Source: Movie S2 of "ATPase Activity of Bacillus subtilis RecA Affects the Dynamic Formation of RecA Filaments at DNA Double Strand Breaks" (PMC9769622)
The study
The authors mutate the ATP-binding (Walker A) motif of RecA, the central protein of homologous recombination, and compare the variants with wild type in the test tube and in living bacteria whose chromosome is cut by an inducible endonuclease.

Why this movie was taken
It is one of three matching movies (wild type, K70A, K70R). It shows cells expressing RecA K70A, a lysine-to-alanine change designed to abolish ATP binding, fused at its C-terminus to sfGFP (green, false colour; brightness reports where the fusion protein is). Cells were grown with xylose. The matching figure says 0.5% xylose for 30 min was used to induce site-specific double strand breaks; xylose also induces an untagged wild-type RecA copy. Live structured illumination microscopy (SIM), z-stacks merged and projected; cells immobilised on agarose. Single panel, 10 frames, clock printed from 0 to 180 s, about 20 s apart. Scale bar 2 µm.

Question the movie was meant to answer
How is RecA K70A-sfGFP distributed inside the cells, and does its arrangement or intensity change over three minutes?

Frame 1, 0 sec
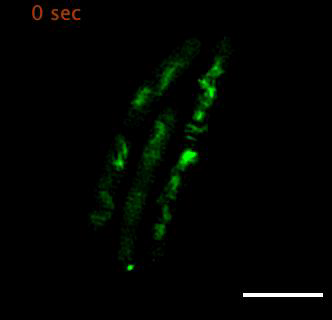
RecA repairs broken chromosomes by homologous recombination. In bacteria generally, nucleases resect a double-strand break to leave single-stranded DNA, and ATP-bound RecA polymerises on it into a filament that searches for an intact copy and pairs with it. In *B. subtilis*, tagged wild-type RecA is known to gather into foci and long threads after such breaks. K70A removes the Walker A lysine, so the movie asks whether RecA designed not to bind ATP can still assemble and remodel. Only the mutant carries sfGFP; xylose should also supply untagged wild-type RecA, so the fusion could be recruited by, or mixed into, wild-type assemblies.

At the start, the fusion is unevenly distributed and differs between cells. In the middle rod it spreads weakly along most of the length, as a largely unassembled or loosely DNA-associated pool would, with one compact spot at a pole. The neighbouring rods hold irregular patches, brightest in the right-hand file, but no clear continuous thread. The patches could be protein on nucleoid lobes, mixed RecA assemblies or aggregates; without a DNA or break marker, I can't tell. The fine parallel stripes in the right-hand file may come from SIM reconstruction, so I would not read them as filaments. Later frames must show whether the patches are mobile.

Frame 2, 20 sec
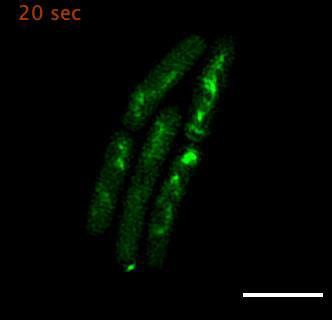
K70A-sfGFP now shows two populations in most rods: a soluble or loosely bound pool that fills the cell to its edges, and denser patches within it. The pool outlines five cells, so the first note was wrong to suggest it mainly for the middle rod. Its appearance in all of them at once within 20 s is unlikely to be coordinated release from DNA; a change in SIM reconstruction or display scaling is the likelier cause, so I would not infer disassembly.

The brightest mass, at the lower right cell's pole facing its neighbour, and the middle rod's polar spot stay put, as slow-exchanging assemblies or aggregates would. In the upper right cell, the patches now form a more continuous lengthwise streak. That could be fusion protein along the nucleoid or co-assembled with wild-type RecA, but one interval cannot separate remodelling from the changed contrast.

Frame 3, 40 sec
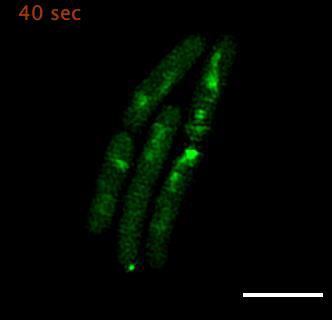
K70A-sfGFP patches are being rearranged within tens of seconds, while the diffuse pool stays much the same. Because that background is now comparable between frames, these local changes are better evidence of remodelling than those in the last interval. The largest is in the lower right cell: a thin curved streak, about 1 µm long at 20 s in the half away from the polar mass, has mostly sunk into the pool. Its protein has dispersed, or it moves too fast to be resolved. A dimmer arm now links the polar mass toward the next patch, so my description of that mass as simply staying put was too static. In the lower left cell, two patches in one half give way to a single short oblique band.

In the upper right cell, the streak is now interrupted: a tapered strand remains in the far half, separate from a spot nearer the neighbouring cell. Stripes around that spot make its shape unreliable.

Subunit exchange with the pool, movement with the DNA or co-assembly with untagged wild-type RecA could each explain this, so it doesn't show that K70A assembles alone. In *E. coli*, filaments containing tagged and untagged RecA also rearrange over tens of seconds (PMC8443446). The middle rod's polar spot persists, more like a stable aggregate.

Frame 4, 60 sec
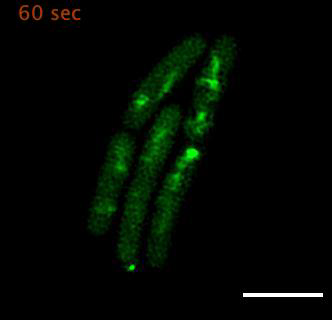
K70A-sfGFP keeps occupying mostly the same sites while its local arrangement changes, as expected if subunits exchange or the underlying DNA shifts around longer-lived assemblies. In the upper left cell, the fusion is more concentrated in a thin streak, under 1 µm long, along the side facing the middle rod, and in a separate compact spot; both were fainter at 40 s. In the upper right cell, the strand persists but now has a crosswise arm at its inner end. The spot nearer the neighbour also remains with the stripes reduced, so it is probably real.

The lower left cell's oblique band has softened into a rounder, dimmer patch at the same site, and a second faint patch now stands out in the other half. Having been oblique in only one frame, the band was weaker evidence of remodelling than I suggested; motion during SIM acquisition could also distort such shapes, including the new arm.

The two polar masses persist. No thread spans a cell, but untagged wild-type RecA could still underlie the short streaks.

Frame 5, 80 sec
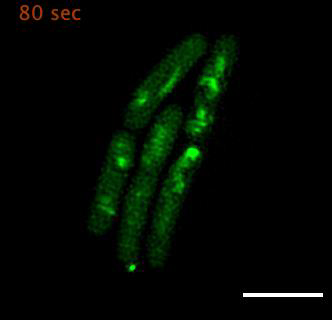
K70A-sfGFP stays at the sites it already occupied, and the one clear gain is in the lower left cell. There, the dim patch left at the 40 s band's site is now a compact bright spot, up from about four to five times that cell's pool; protein has probably gathered there, or a spread assembly has condensed. In the other half, the faint patch now shows a thin oblique bar about 0.5 µm long. Elsewhere the assemblies are no brighter against the pool and several are slightly dimmer, so this is not general recruitment.

The upper left cell's streak has lasted another 20 s and is now straighter and more even, still under 1 µm, which favours a real elongated assembly, perhaps shared with untagged wild-type RecA. In the upper right cell, the crosswise arm also persists, now bent into a hook and less joined to the strand. Stripes have returned beside the spot near the neighbour, so detail there remains unreliable.

The lower right polar mass holds. The middle rod's "polar" spot lies at or just beyond the edge of the cell's diffuse pool, so it may not be intracellular.

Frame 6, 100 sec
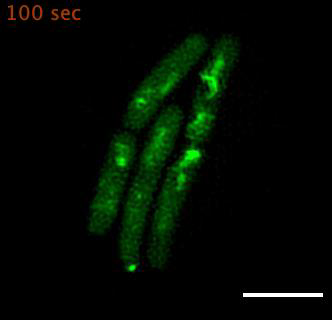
K70A-sfGFP stays at its established sites, but the assembly in the lower right cell now reaches further from its pole. The arm first seen at 40 s is brighter and runs inward from the polar mass almost to the next patch. Recruitment from the pool, spreading along DNA or a turn of the structure could each do this. Such flexibility argues against an entirely inert clump, and untagged wild-type RecA may contribute.

The upper right cell's hook persists, thinner and sharper, beside its strand, so it now looks like a real assembly. The lower left cell's compact spot also holds, but the oblique bar in its other half has faded into the pool. Having been distinct in one frame, it supports neither lasting assembly nor loss. The upper left streak is dimmer and less defined; one frame cannot show disassembly. The nearby spot looks ring-like, too small to trust in SIM.

The pool brightens in all cells together, by about 15% overall, as it does in the matching wild-type movie, so this is probably display scaling rather than release of K70A from its assemblies. A dim gap still separates the middle rod's pool from its polar spot, so whether that spot is inside the cell stays open.

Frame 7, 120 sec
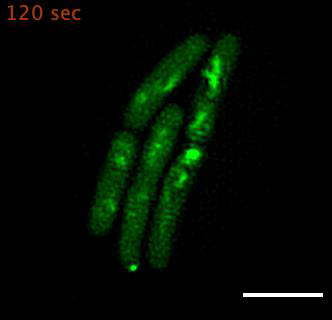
K70A-sfGFP still holds its established sites, but the link between two of them in the lower right cell has largely gone. The arm has shrunk to a stub on a now compact polar mass, with a dim gap before the next patch. Subunit loss, retraction or DNA movement could each do this, as could motion during SIM acquisition. The 100 s reach was therefore transient, weaker evidence of growth or flexibility than I suggested.

In the upper right cell, hook and strand now form one thick lengthwise body with a short side arm. They may be parts of one assembly, perhaps shared with untagged wild-type RecA, that bends or shifts with the nucleoid.

The upper left streak is distinct again, so its dimming was not lasting disassembly; its neighbouring spot has lost the ring shape and dimmed. The lower left compact spot is fainter too. The pool again brightens slightly in every cell, probably through display scaling, so I cannot tell whether these spots released protein into it. No thread spans a cell.

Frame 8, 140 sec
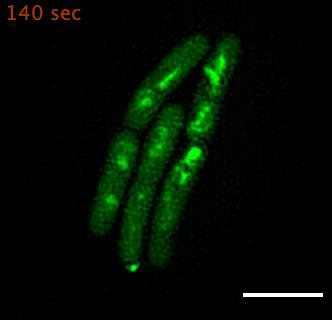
K70A-sfGFP keeps most of its assemblies in place, but one shifts within its cell. The upper left streak, thin and straight at about 0.7 µm, has moved sideways by about 0.1 µm, from the flank it had followed to near the midline, while the cell outline stays put. That step is close to SIM's resolution limit; movement with the nucleoid could cause it. Having lasted at one position along the cell since the first frames, the streak is probably a real elongated assembly, on DNA or mixed with untagged wild-type RecA.

In the lower left cell, a compact spot about 0.3 µm across now stands out in the half away from the established spot, where the fusion had been faint. In the upper right cell, the thick body resolves into two arms meeting at their inner ends, much like the earlier hook and strand, so their apparent merging at 120 s may have been motion blur.

The lower right polar mass again extends toward its neighbouring patch. Because this link comes and goes, I was too quick to call its reach transient; real flexing remains possible. The pool's small rise again looks like display scaling. No thread spans a cell.

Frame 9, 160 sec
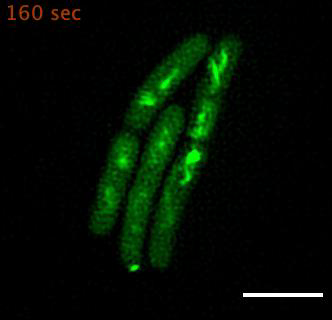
K70A-sfGFP assemblies in the upper right cell are moving apart. The two-armed body has shifted toward the far pole and the assembly near the neighbour has shifted toward that neighbour, so the distance between them has grown from about 1.2 to 1.5 µm while the cell ends stay put. Whole-cell drift cannot do this; nucleoid movement carrying DNA-bound protein could, as could redistribution within each assembly. The crosswise arm has also thinned and swung closer to the cell's long axis. A mixed filament with untagged wild-type RecA could bend this way too, so neither change shows that K70A polymerises alone.

In the lower right cell, the polar mass now carries a thin, wavy tail, about 0.5 µm long, that runs inward through the place of the next patch. I had treated mass and patch as separate sites with a link that came and went, but they may be one bent thread moving in and out of clear view.

The upper left streak persists, brighter at its inner end. Its neighbouring spot has broadened into parallel stripes, probably a SIM artefact. The lower left cell's newer spot has stretched into a dimmer lengthwise body about 0.5 µm long.

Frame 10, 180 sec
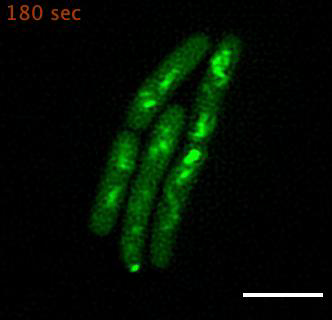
K70A-sfGFP ends the three minutes with the upper right cell's two assemblies still separating, now about 1.7 µm apart. The two arms give way to a compact, curled body with a kinked inner end, nearer the far pole, while the other assembly is a lengthwise body about 0.35 µm from the boundary with its neighbour. A moving nucleoid or coiling of a flexible assembly could reshape the curled body within 20 s, but so could motion during SIM acquisition; the separation, continued over two intervals, is better supported.

In the lower right cell, the wavy tail is replaced by a separate patch beside the polar mass, so my one-bent-thread idea at 160 s rested too heavily on one frame. Beyond that patch, a faint wavy streak of about 0.8 µm now stands out from the pool, over the stretch where a streak was lost early on. The upper left streak persists, and the lower left cell's lengthwise body brightens. The middle rod's paired patches are somewhat clearer, which one frame cannot establish as recruitment.

The fusion therefore retains a diffuse pool and long-lived assemblies, some of them mobile, without cell-spanning threads. Untagged wild-type RecA may support the streaks, so their presence does not show that K70A polymerises alone.

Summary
In bacteria generally, ATP-bound RecA polymerises on single-stranded DNA at resected breaks and searches for an intact copy. Here, K70A-sfGFP forms a cell-filling pool plus local assemblies, probably alongside untagged wild-type RecA. At 0 s, the fusion appears patchy in most cells. The pool outlines all five cells from 20 s, but that jump is probably display scaling or reconstruction rather than release from DNA.

Assemblies then persist while their shapes vary. The lower right polar mass and the middle rod's polar spot last from 0 to 180 s. The upper left streak, present from 0 s, is about 0.7 µm long at 140 s, when it shifts about 0.1 µm from the flank toward the midline. In the lower right cell, a curved streak of about 1 µm fades between 20 and 60 s; a fainter wavy one shows there at 180 s. In the upper right cell, a strand (40 s) becomes strand plus hook (100 s), two arms (140 s) and a curled body (180 s). That assembly and the one nearer the neighbour stay 1.0–1.1 µm apart until 100 s, then separate to about 1.7 µm.

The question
K70A-sfGFP is distributed as a diffuse pool with a few patches and streaks per cell, and no thread spans a cell. The matching wild-type movie shows no cell-spanning thread either, so this is not evidence of a K70A defect. Arrangement changes locally: the upper right separation is the clearest movement, because the cell ends stay put.

The movie answers the question partly. Distribution is clear from 20 s onward and rearrangement is likely, but 20 s sampling, motion during SIM and stripes limit the detail. Intensity is unanswered: the pool's displayed brightness almost doubles from 20 to 180 s while the empty background also rises, the wild-type movie brightens similarly, and the brightest mass is clipped. Nor does the movie show whether K70A assembles without wild-type RecA; with a few cells per strain, it cannot rank the variants.

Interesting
First, neighbouring cells differ: the right-hand file carries large assemblies throughout, while the middle rod holds mainly a broad, dim concentration in one half. Break number, wild-type RecA level or fusion level could vary. The difference is clear, its cause unknown. Test it with a cut-site marker, a no-cut control and a strain lacking wild-type RecA.

Second, both right-hand cells hold fusion protein toward their facing poles throughout. If they are sisters, this could reflect matching chromosome positions or inherited aggregates; in undamaged *E. coli*, RecA also forms storage structures that appear to lie outside the nucleoid (PMC6363387). I am sure of the placement, unsure of kinship. Membrane and DNA dyes, an origin marker and lineage imaging would help.

Third, the upper right assemblies separate by about 0.6 µm in 80 s while the upper left streak holds its place along its cell. Nucleoid movement, or sister DNA regions moving apart, could carry bound protein; redistribution within each assembly could also shift its centre. I am fairly sure of the separation, less sure of the finer reshaping. A DNA dye, faster imaging with fixed cells as a control, photobleaching and differently tagged wild-type RecA would separate movement, exchange and co-assembly.

